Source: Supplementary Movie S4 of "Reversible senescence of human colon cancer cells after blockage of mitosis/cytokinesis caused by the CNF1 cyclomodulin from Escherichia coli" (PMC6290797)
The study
CNF1 is a bacterial protein toxin that activates Rho-family GTPases; earlier work linked it to enlarged, multinucleated cells. The authors treat cultured HCT-116 human colon cancer cells with purified CNF1, then remove it and follow what becomes of the cells.

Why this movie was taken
Cells were treated with 5 nM CNF1, labelled live with a DNA dye, and those with DNA content above 4C (polyploid) were collected by cell sorting and cultured in fresh medium without toxin. This recording comes from the second 7 days after CNF1 treatment; the exact day is not given. It is a single panel of phase contrast microscopy, with no fluorescence shown, at 37 °C and 5% CO2. One image was taken every 10 min; the printed clock (h:min) runs from 00:00 to 50:00 and counts from the start of recording, not from toxin removal. Scale bar 50 µm.

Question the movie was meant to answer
What do the different cells in this culture do over about two days in toxin-free medium, in shape, division and survival?

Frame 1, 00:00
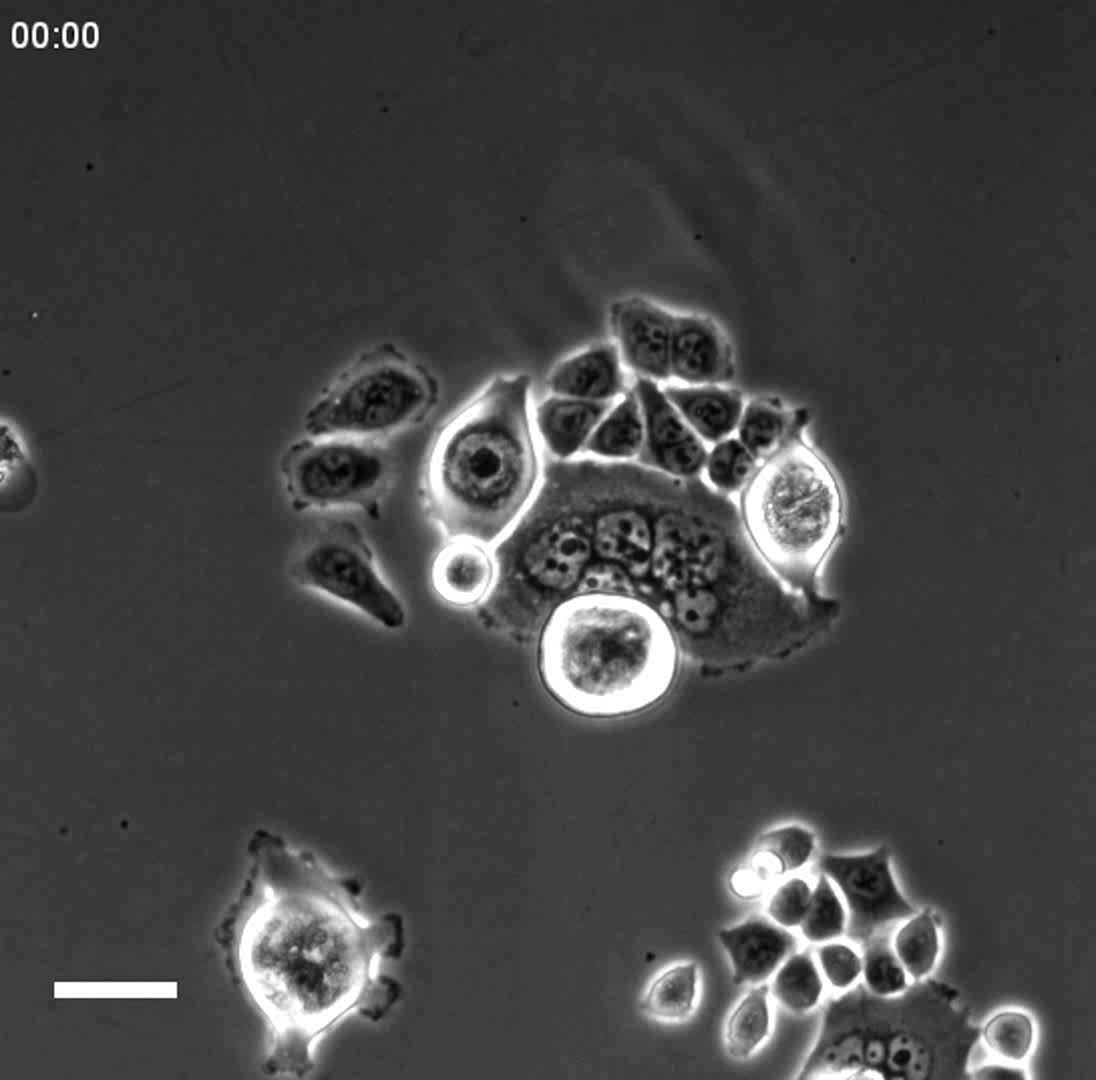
HCT-116 cells are near-diploid epithelial cells that normally grow as compact islands, rounding up for mitosis and using RhoA-driven actomyosin to split in two. CNF1 deamidates a glutamine in Rho, Rac and Cdc42 and so blocks GTP hydrolysis, leaving them active. Earlier work links this to spreading, failed cytokinesis and genome reduplication, which yield giant cells with one or many nuclei. With the toxin removed, the question is whether these polyploid cells persist, die or divide into smaller offspring.

The culture is already strikingly mixed, although it was sorted for DNA content above 4C. One giant cell, about 140 µm across, holds at least five nuclei with prominent nucleoli, and its thin, ruffled margin shows that it is adherent and has active actin. A neighbour carries a single large nucleus, so not every big cell is multinucleate. Packed against the giant are cells of about 20–25 µm, close to ordinary HCT-116 size, and a second island repeats this pairing. The small cells could be progeny of polyploid cells or diploid cells that escaped sorting; one frame cannot say. The very refractile round cell, over 50 µm wide, has lost its spread shape, either for mitosis or because it is detaching and dying.

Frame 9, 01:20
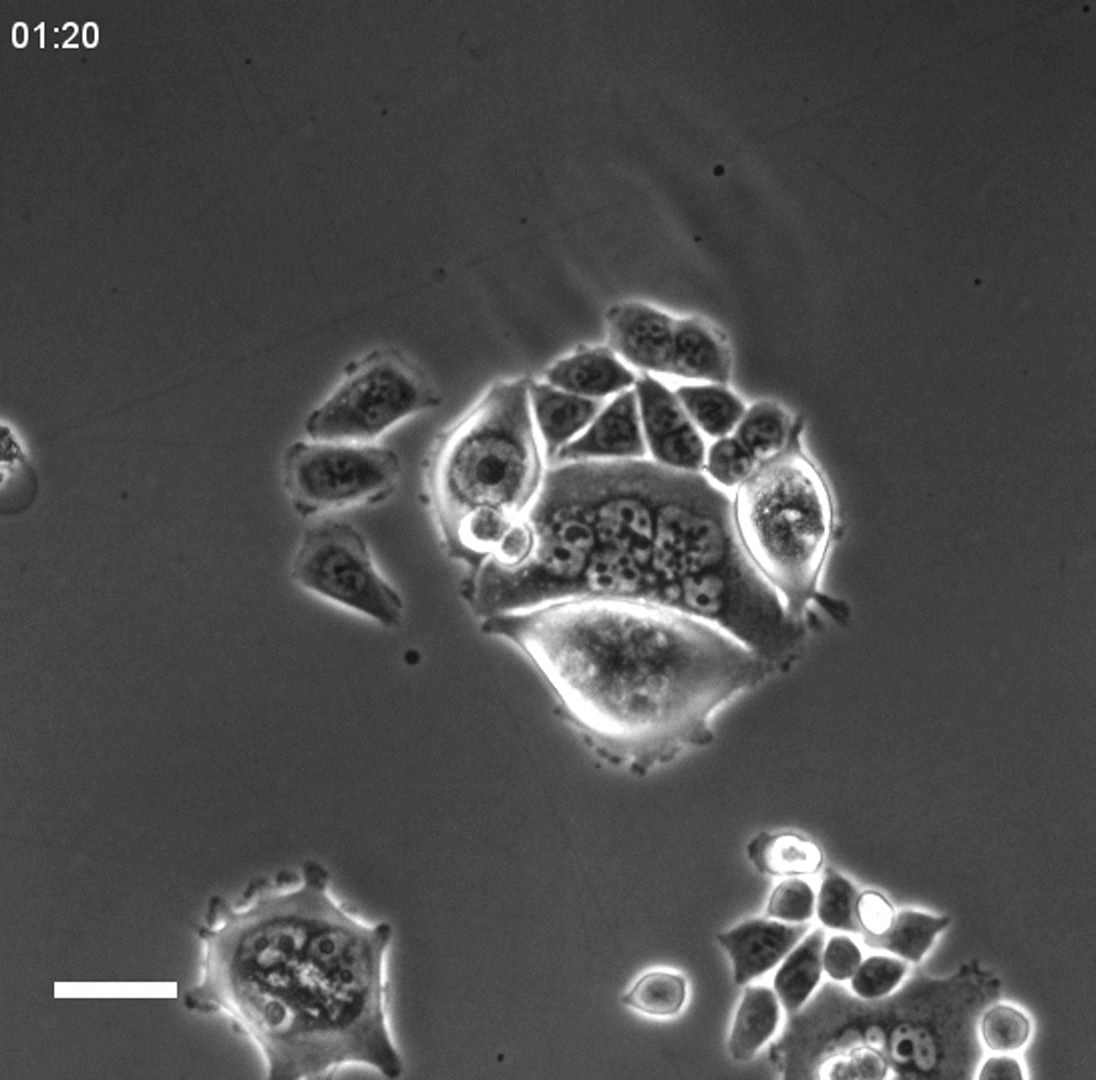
The largest rounded cell has settled back onto the substrate without dividing, so the earlier worry that it was detaching to die now looks unlikely. It stays round until about 00:30, when a ruffled lamella appears at its free edge, and by 01:20 it has flattened into one broad, pointed cell. No furrow forms. This fits exit from mitosis without cytokinesis, by slippage or failed cleavage, which would keep its genome polyploid; simple re-adhesion is also possible, since we see neither its entry into rounding nor its chromosomes. The isolated giant spread earlier, within 30 min, and now shows several unequal nuclei, perhaps the result of a similar failed exit.

A much smaller round cell beside the mononucleate neighbour behaves differently: it blebs at 00:30 and becomes two similar bodies by 00:40. That is probably a bipolar division, although apoptotic fragmentation is not excluded until they respread. In the second island, another small cell rounds up around 00:50, with its fate still open.

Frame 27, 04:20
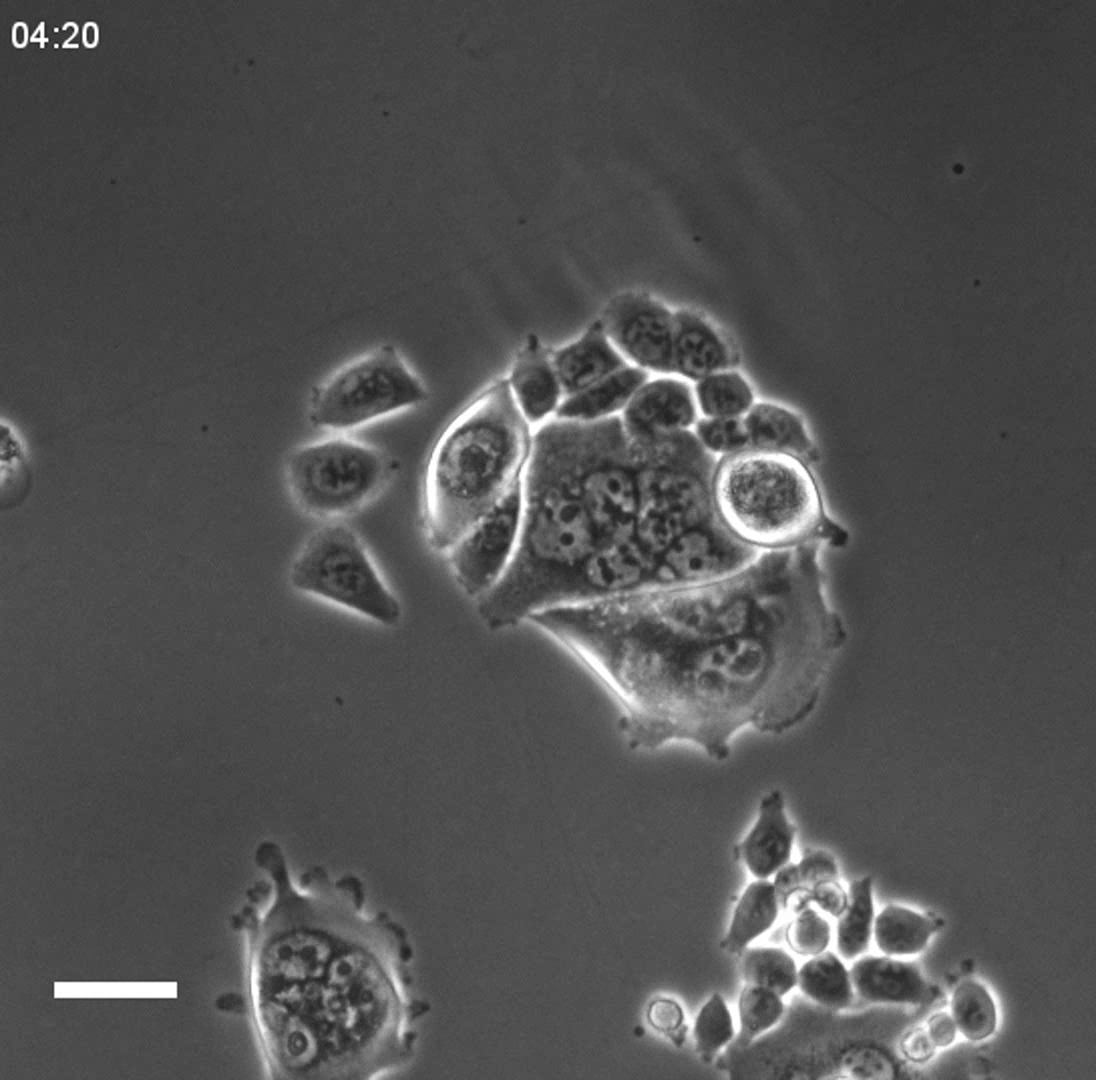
The large cell that flattened now shows several unequal, vesicle-like nuclei, which become visible from about 01:50 as it spreads. This strengthens the earlier reading of mitotic exit without cytokinesis: envelopes probably re-formed around scattered chromosome groups, leaving one multinucleated cell. Nuclei hidden by its former thickness remain an alternative.

Another enlarged cell, on the giant's flank, now withdraws its pointed ends from about 02:50 and becomes a sphere roughly 40 µm wide by 03:50, with no visible nuclear outline. That suggests mitotic entry, so polyploidy has probably not stopped its cycle; no furrow has formed yet. The five-nucleus giant stays spread, in apparent interphase.

The small cell that cleaved beside the mononucleate neighbour fails to finish. Its two halves keep a cleft for about an hour, share one outline from about 01:50, round up as one body by 02:20 and respread by 02:50 as a single cell wedged between that neighbour and the giant. This is what furrow regression before abscission looks like, though a daughter hidden underneath is possible. At the second island, two small rounded cells each become paired bodies by 02:20, consistent with division, but pale round bodies remain and some may be dying.

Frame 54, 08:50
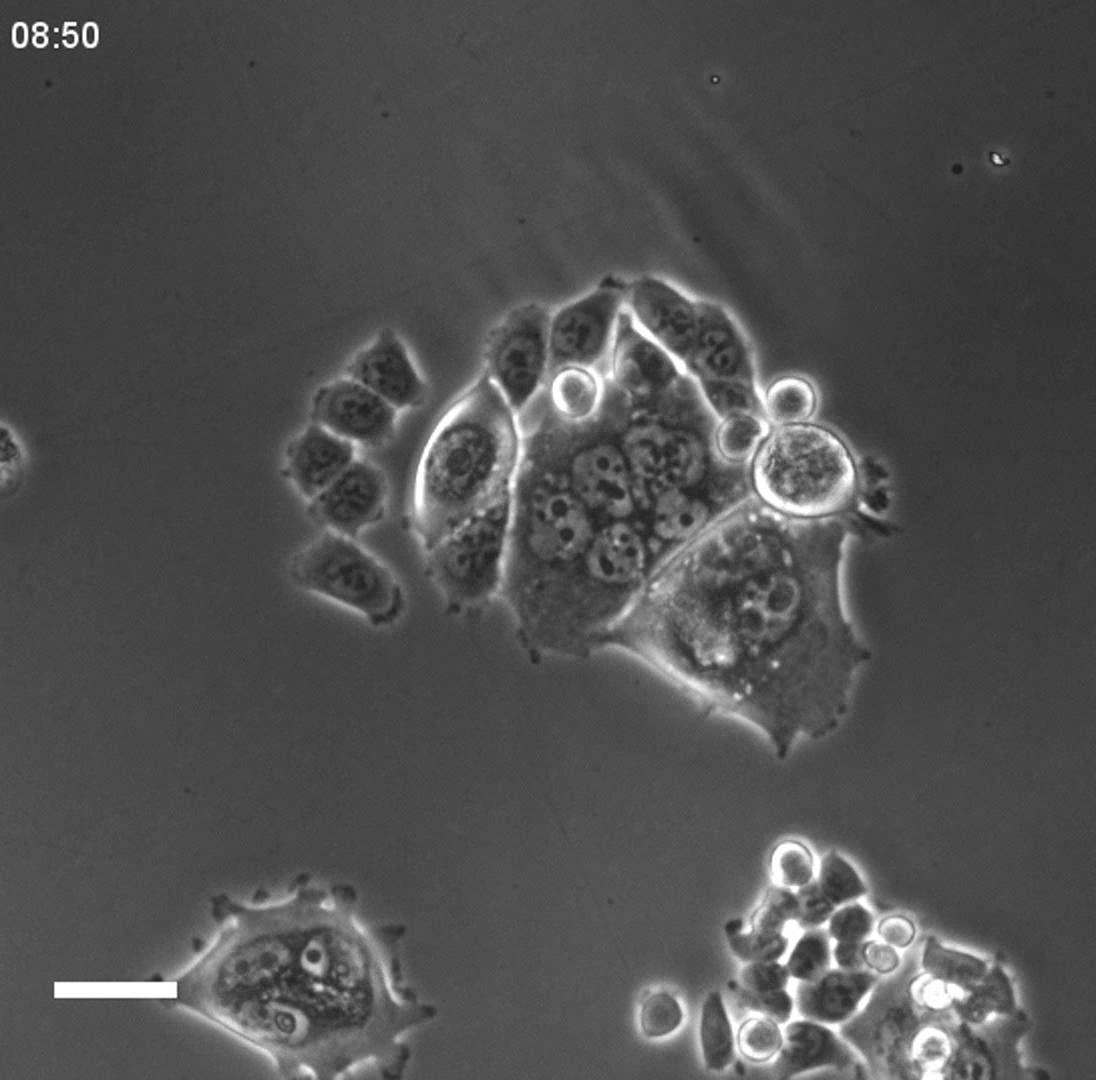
The small cells now complete ordinary divisions while the large sphere stays stuck. Among the three separate cells beside the mononucleate neighbour, the middle one is round by 05:00 and two by 05:50. The upper one is round by 05:50 and cleaved by 06:40. All four daughters respread by 08:50, turning three cells into five, so furrowing, abscission or near-abscission, and re-adhesion can work well in this culture, although their ploidy and ancestry are unknown.

The roughly 40 µm cell on the giant's flank has stayed round without a furrow for about five hours since 03:50. This suggests prolonged mitosis, probably spindle-checkpoint arrest while too many chromosomes or spindle poles fail to align; a non-mitotic, failing cell is still possible. Three small cells near the giant have also rounded, their fates open.

The five-nucleus giant remains in apparent interphase and spreads its margin into space vacated by its multinucleate neighbour, which pulls in its long tip and gains bright granules, perhaps vesicles or a stress response.

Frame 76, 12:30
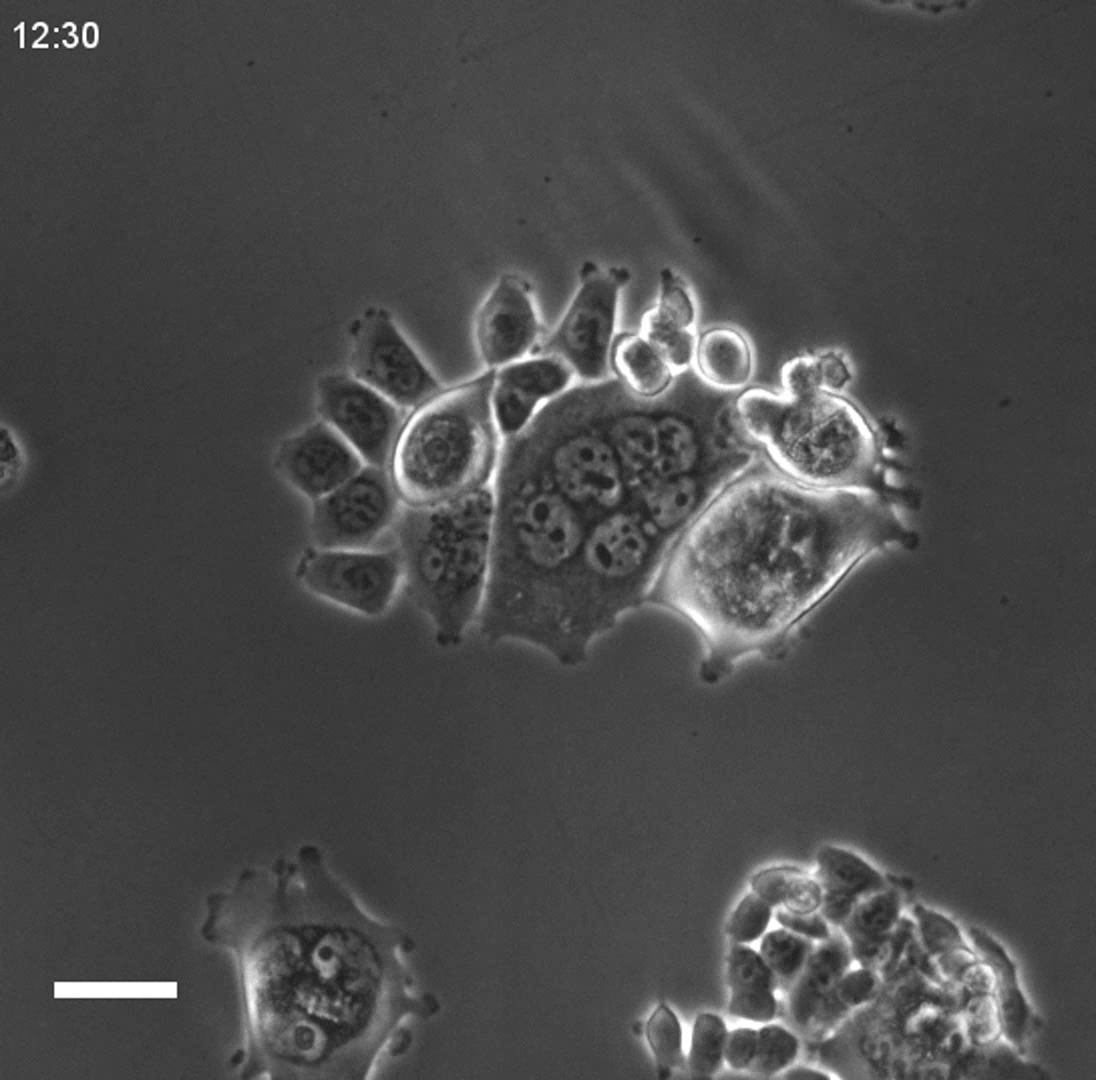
The large sphere on the giant's flank loses its spherical shape without dividing. Still round at 10:00, it is drawn into a thick, pointed spindle by 10:40, more than six hours after rounding, as one body. No complete furrow is seen, but it stays raised and refractile at 12:30 and no nuclei appear, so it has only partly respread. Mitotic slippage, which would preserve its polyploidy, and a continuing arrest or stress both fit.

The three small cells that had rounded nearby each become paired bodies by about 09:10–10:40. This fits rapid bipolar division, although the pair beside the mononucleate cell respreads so tightly that two separate daughters cannot be confirmed. Other cells along the giant's edge round, bleb or split in turn, while the five separate small cells remain alive and join the island, probably restoring epithelial contacts.

The granular multinucleate cell abruptly contracts between 11:50 and 12:30, and its nuclear outlines blur. It may be re-entering mitosis, but thickening alone or stress-driven retraction could explain this. The five-nucleus giant still keeps all its nuclei in apparent interphase.

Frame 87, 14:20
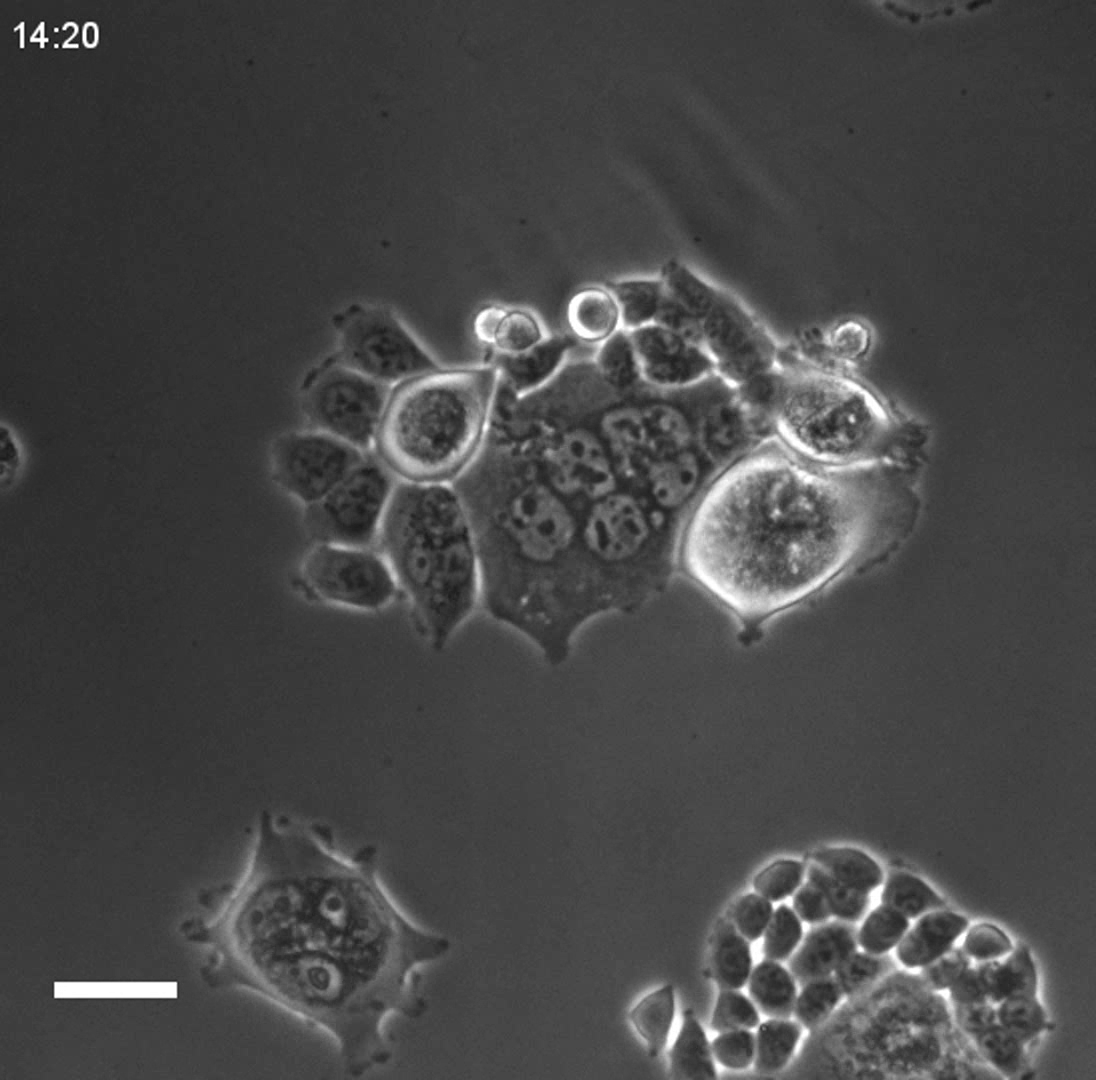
The small cells keep cycling around the giant while the large ones change shape without dividing. A round cell on the giant's edge becomes two by 13:10. Another, still spread at 12:50, is round by 13:10 and paired by 13:40, so its rounding-to-cleavage time is well under an hour, as expected of a working bipolar mitosis. Its neighbour is round by 14:20. Earlier rounded bodies flatten into close-packed cells, mostly favouring division over death, although the small refractile body by the upper large cell may be dying. That upper large cell is the one that rounded for hours on the giant's flank; it is still thick, undivided and without visible nuclei.

The elongated cell on the giant's opposite flank, wedged below the mononucleate neighbour, now shows several small nuclei. It is the small cell whose two halves rejoined at about 02:00, so failed cytokinesis has probably turned an ordinary-sized cell into a new multinucleate one, without toxin in the medium.

The granular multinucleate cell tightens until about 13:20, then extends a thin lamella from its free side by 14:20. With no furrow and its attachments kept, an actomyosin contraction and respreading cycle seems as likely as mitosis. The five-nucleus giant stays in apparent interphase.

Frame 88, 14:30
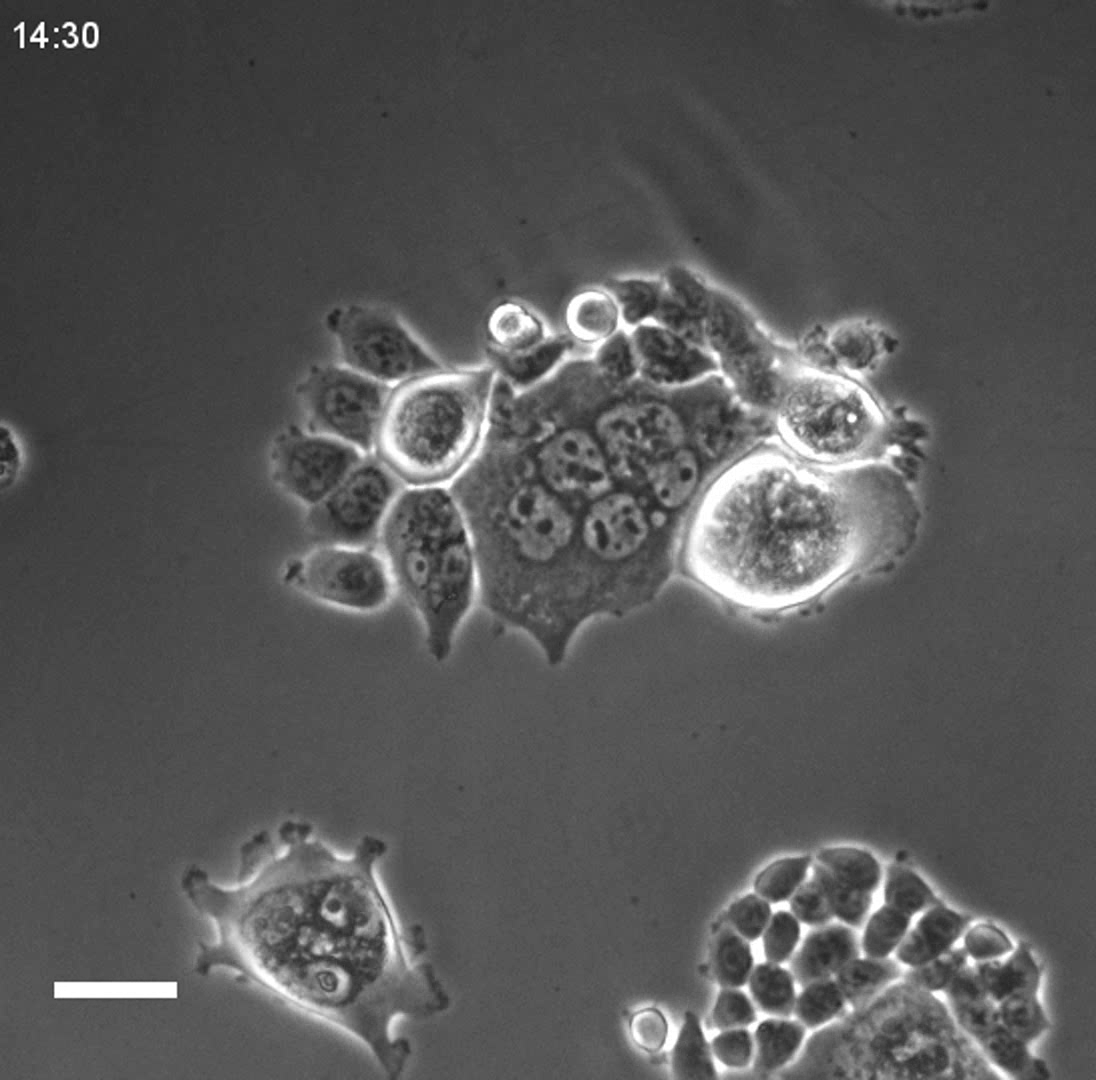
The enlarged cells are mainly remodelling actin and adhesion in these 10 minutes, not dividing. The isolated multinucleate giant moves its ruffled, foot-like protrusions to new sites around its margin, with concave, tensed edges between them, while its nuclei and large nucleoli persist. This fits Rac-driven protrusion balanced by Rho-driven contraction in an interphase cell. Lingering CNF1 signalling could contribute, but such ruffling does not require it.

The granular multinucleate cell rounds further and lets go of its pointed lower attachment, yet keeps its lamella. That still suggests local contraction more than full mitotic rounding, and there is no furrow.

The small refractile body by the upper large cell flattens and ruffles, so my suggestion that it was dying now looks unlikely; it is probably respreading, perhaps after mitosis. The pointed cell beside the second island becomes round, either entering mitosis or losing adhesion. The five-nucleus giant remains in apparent interphase.

